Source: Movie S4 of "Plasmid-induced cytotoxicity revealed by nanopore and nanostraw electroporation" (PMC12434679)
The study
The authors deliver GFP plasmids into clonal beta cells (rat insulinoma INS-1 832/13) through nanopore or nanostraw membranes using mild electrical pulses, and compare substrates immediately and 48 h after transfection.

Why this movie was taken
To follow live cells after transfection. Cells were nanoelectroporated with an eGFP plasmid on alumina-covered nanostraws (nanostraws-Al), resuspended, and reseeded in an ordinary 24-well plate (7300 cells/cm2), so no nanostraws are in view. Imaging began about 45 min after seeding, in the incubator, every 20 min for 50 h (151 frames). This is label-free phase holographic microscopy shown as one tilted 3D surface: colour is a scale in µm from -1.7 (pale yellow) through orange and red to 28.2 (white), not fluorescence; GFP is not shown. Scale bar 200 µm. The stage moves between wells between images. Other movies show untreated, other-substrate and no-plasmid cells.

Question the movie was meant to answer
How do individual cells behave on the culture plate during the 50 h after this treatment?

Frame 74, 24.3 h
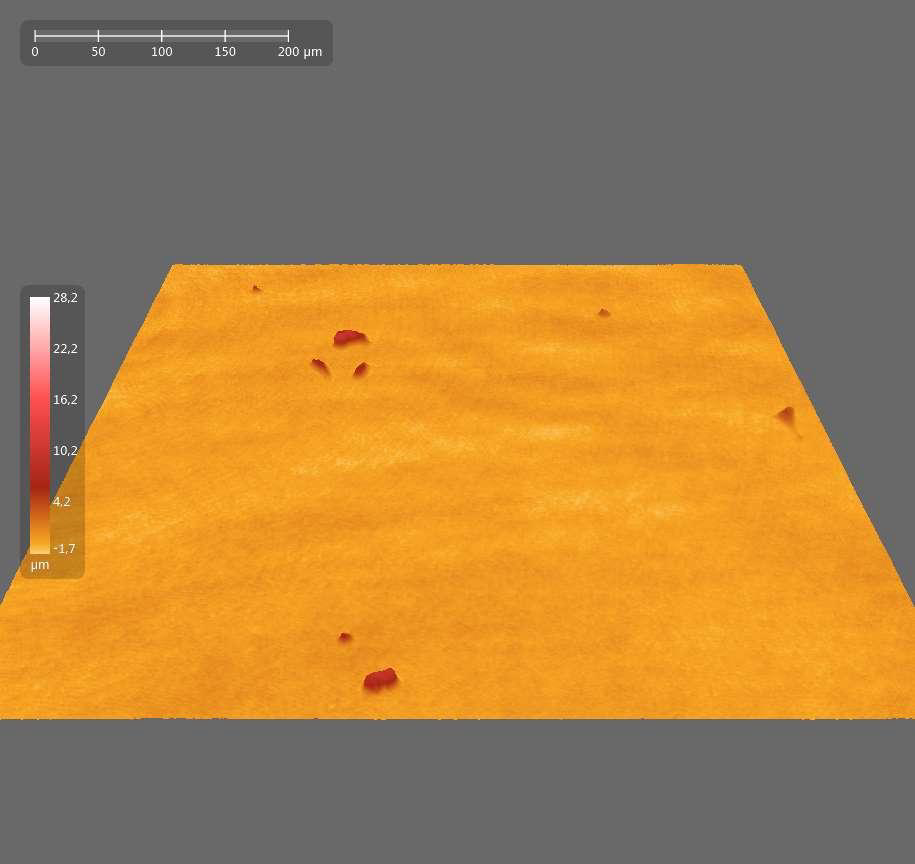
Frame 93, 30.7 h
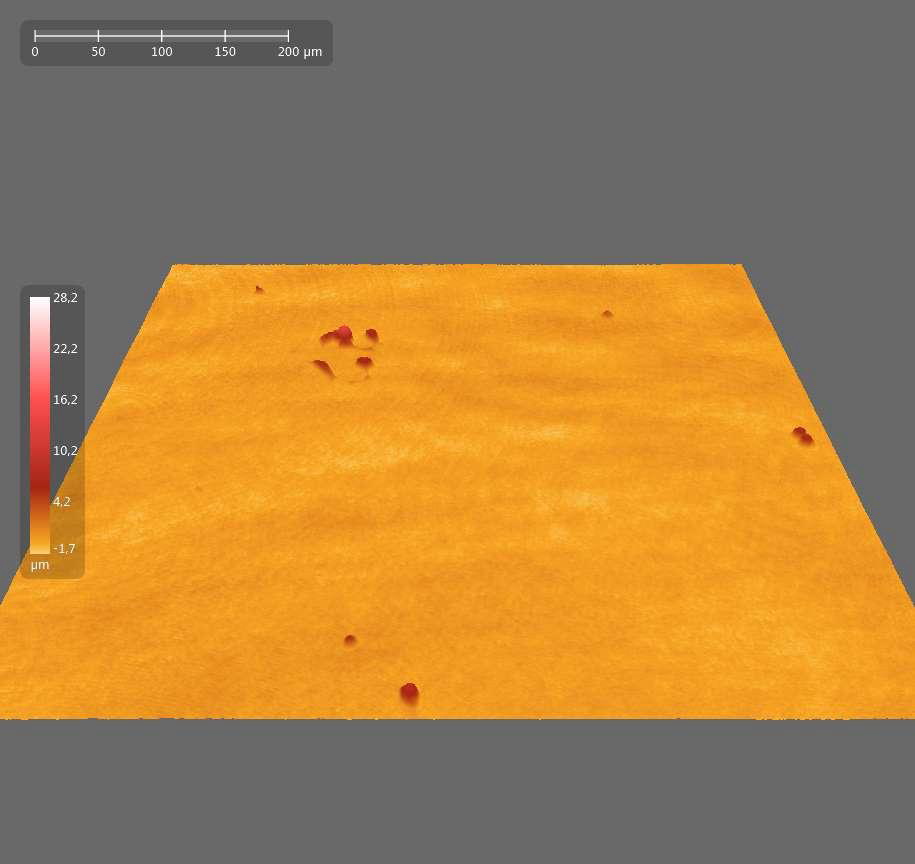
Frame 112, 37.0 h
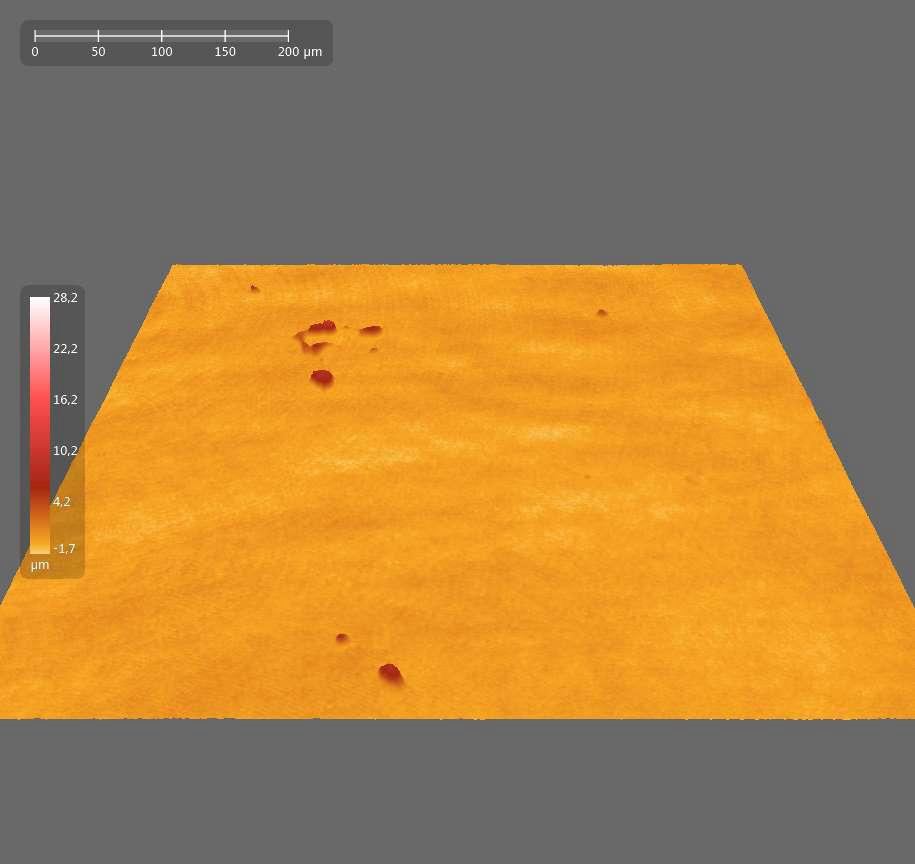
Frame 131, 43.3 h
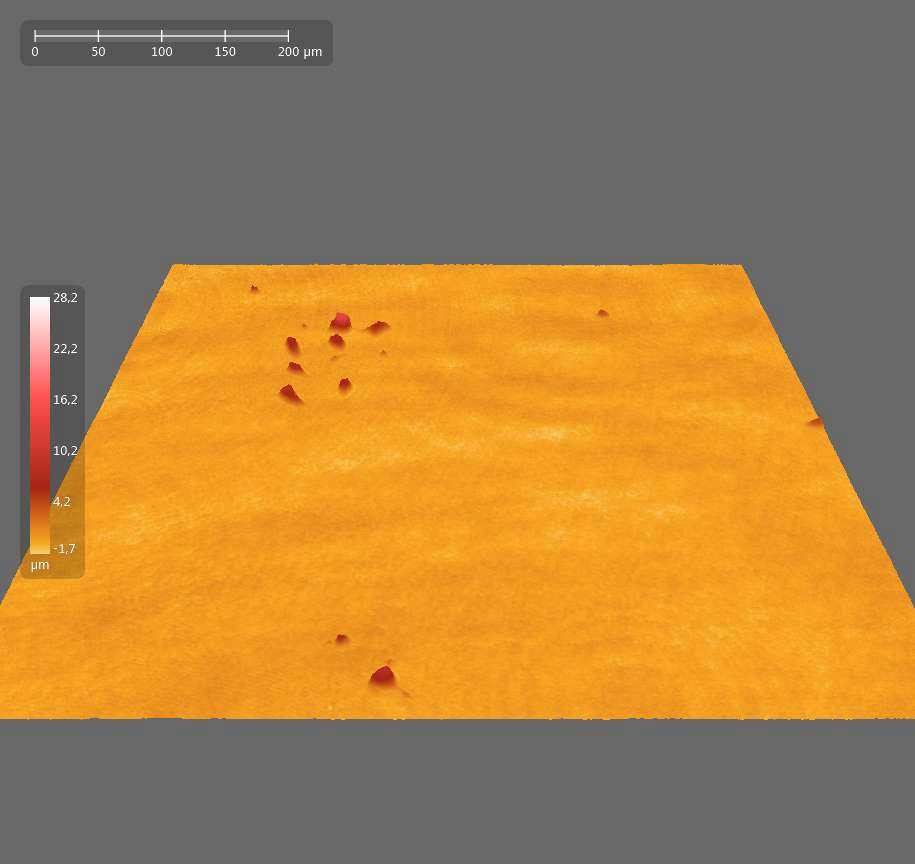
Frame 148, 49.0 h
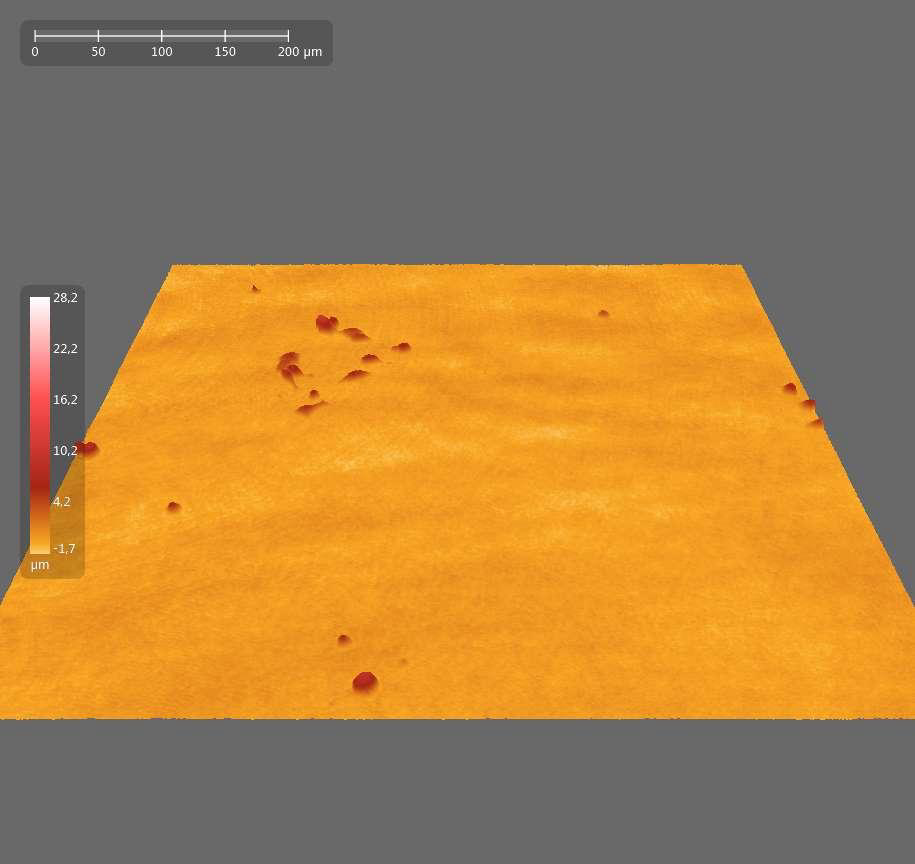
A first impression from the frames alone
The cell that divides at 44 h rounds up where a tiny static dot had been, so it may be a very flat, nearly invisible cell rather than one that jumped 40 µm. Seen: a small low dot sits nearly fixed right of the colony from at least about 35.7 h to 43.3 h. At 44.0 h a tall rounded body stands at essentially that spot, the dot is no longer separate, and by 44.3 h the body is two equal halves. The notes derive this body from the cell in front of the rear mound, which requires a jump of about 40 µm. In the same interval the rear mound changes from a peak to a wider bar, so that front cell could instead have merged into the mound. Inference, first reading: the dot is the thick centre or an edge of a broad cell too thin to stand out, which fits the thin curved rims seen in this area from about 29 h, and the cell retracts to divide. Second reading: the dot is a residual adhesion of the front cell, which was reeled along a retraction fibre to it. Third: coincidence with debris. A hidden flat cell would mean that body counts, and possibly the apparent immobility of cells, underestimate spreading.

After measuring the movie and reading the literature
Dividing cell jumped; it was not hiding flat
In the one event examined, a cell that seemed to rise out of a tiny speck just before dividing was most likely its rounded neighbour, which moved about 40 µm between two images, because no measurable flat cell lay around the speck.

At 44.0 h a rounded cell stands where, for 12 hours, there had been only a speck, and 20 minutes later it has split in two. The first reader asked whether the speck was the visible tip of a cell spread too thin to see. The pixels are as described; that reading fails. This is one event, with no image of the cell in transit.

The speck has a history. Between 29.7 and 31.3 h a cell pulls away to the right of the mound, leaving a thin bridge; by 31.7 h only the speck remains. It then keeps a volume of about 51-76 µm3 and creeps about 15 µm in 12 h. It is most simply a cell remnant on the plate (inference).

A hidden cell must contain a cell's volume. Around the speck, in frames 119-132 stacked in plate coordinates, the surface is indistinguishable from empty plate at five radii from 12 to 35 µm (z -1.9 to 0.9), whereas a synthetic 1000 µm3 cell added at the same place stands out at every radius (z 18 to 54). The injection was made in the rendered heights; raw phase was not available, and a natural thin-cell control failed.

Where did the body come from? The front cell compacted from 42 h on, as cells do before mitosis (established knowledge), and vanished in the very frame the body appeared. Had it merged into the rear mound, the mound should gain 1000 µm3; it went from 3079 to 2930 and then 2609. Its change from peak to bar repeats the two-lobed form of 39-41 h. Against this, the new body measured 40-50% larger than the front cell for two frames, and colony volume scatters by more than 600 µm3, so volumes support rather than decide. I put the front cell's identity with the divider at about 88%, and its move at 36-41 µm.

Why it stopped within 6 µm of the speck is untested. Retraction fibres are known to tether rounding cells and guide daughters, but none is detected on the connecting line. Loosening, a nudge from medium motion and recapture explain it at least as well; the paper reports detachment around division and stage-driven motion of loose cells. No cell-at-a-speck case appeared in 4 other movies; S2 has one loose analogue, daughters leaving their place within one interval.

The paper does not mention the event; Fig. 9 only circles the colony, and Figs S3, S8 and S9 do not show it. The modest lesson: this event gives no evidence that body counts miss flat cells, and lineage links near division should allow for occasional large jumps.

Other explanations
A. Hidden flat cell around the dot, rounding up in place (about 3%). For: co-location; dot no longer separate; body larger than the front cell. Against: no excess height at any of 5 radii (z -1.9 to 0.9) where an injected 1000 µm3 cell gives z 18-54; excess volume 10±14, 13±20, 4±27 µm3 within 12, 15, 20 µm; the dot's origin as a bridge remnant removes the need for a cell there. Limits: rendered, background-flattened 8-bit images; the injection was added after rendering, so phase loss before rendering is not tested.
B. Front cell merged into the mound while another cell supplied the body (about 5%). For: mound is occluded and noisy. Against: its volume falls rather than gaining 1000; its two-lobed form predates the event.
C. A floating cell landed there while the front cell floated off (about 4%). For: floaters occur and the paper describes detachment. Against: it would have to land and divide within 20 min just as a rounding neighbour left.
D. Unrelated debris under the landing site (open; concerns only the dot's role). For: one event, noticed after the fact; rough estimate of a few per cent chance of landing within 6 µm of one of about three such specks. Against: the dot was cell-derived and was gone once the daughters parted.
E. Artefact (unlikely): stage shift was about 5 px at 132-133, but debris correction leaves the jump intact.

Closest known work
Nearest opened: PMC7614879 (passages). Rounding mitotic cells stay tethered by retraction fibres, which guide respreading into the mother's footprint; oncogenic Ras severs fibres and cell displacement rises. Same: rounding cell, persistent adhesions as position memory. Left as new: a relocation of about 40 µm to beside one remote remnant, in one INS-1 cell, with the fibre itself unseen.
PMC10165398 (passages): rounding and detaching HeLa cells leave retraction fibres; tips stay put in mitosis, adhesions slip on enzymatic detachment. Same: residues after rounding. Differs: no transport of a cell to a residue in the passages read.
PMC10104879 (abstract opening only): mitotic cells reduce matrix adhesion and strengthen adhesion to neighbours; fits loosening before division.
PMC11473597, PMC7617726 (abstract openings only): migrasomes on retraction fibres; a conceivable identity for such dots, not tested.
PMC12434679 (source, opened): detachment after mitosis in this condition.

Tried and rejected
Fibre search between front cell and dot (median of frames 119-132): -0.11 µm on the line against -0.21 to -0.05 on parallel lines; nothing detected, and a fibre may be below resolution. Automated search for relocations over 20 µm in all five movies: 20 candidates; most I could judge from thumbnails were link errors in crowded fields or cells meeting neighbours, and those below 30 µm were not viewed. S1 frame 14 is a loose cluster rearranging at 4.3 h, not a division. An attempt to measure a real thin spread cell at the right edge as a natural positive control failed: the script returned a near-constant object in all frames (probably the field edge), so those numbers in a check are discarded and only the synthetic injection is used. Absolute volumes are not trusted: the render hides the rear of tall cells and the height-to-pixel factor was estimated.

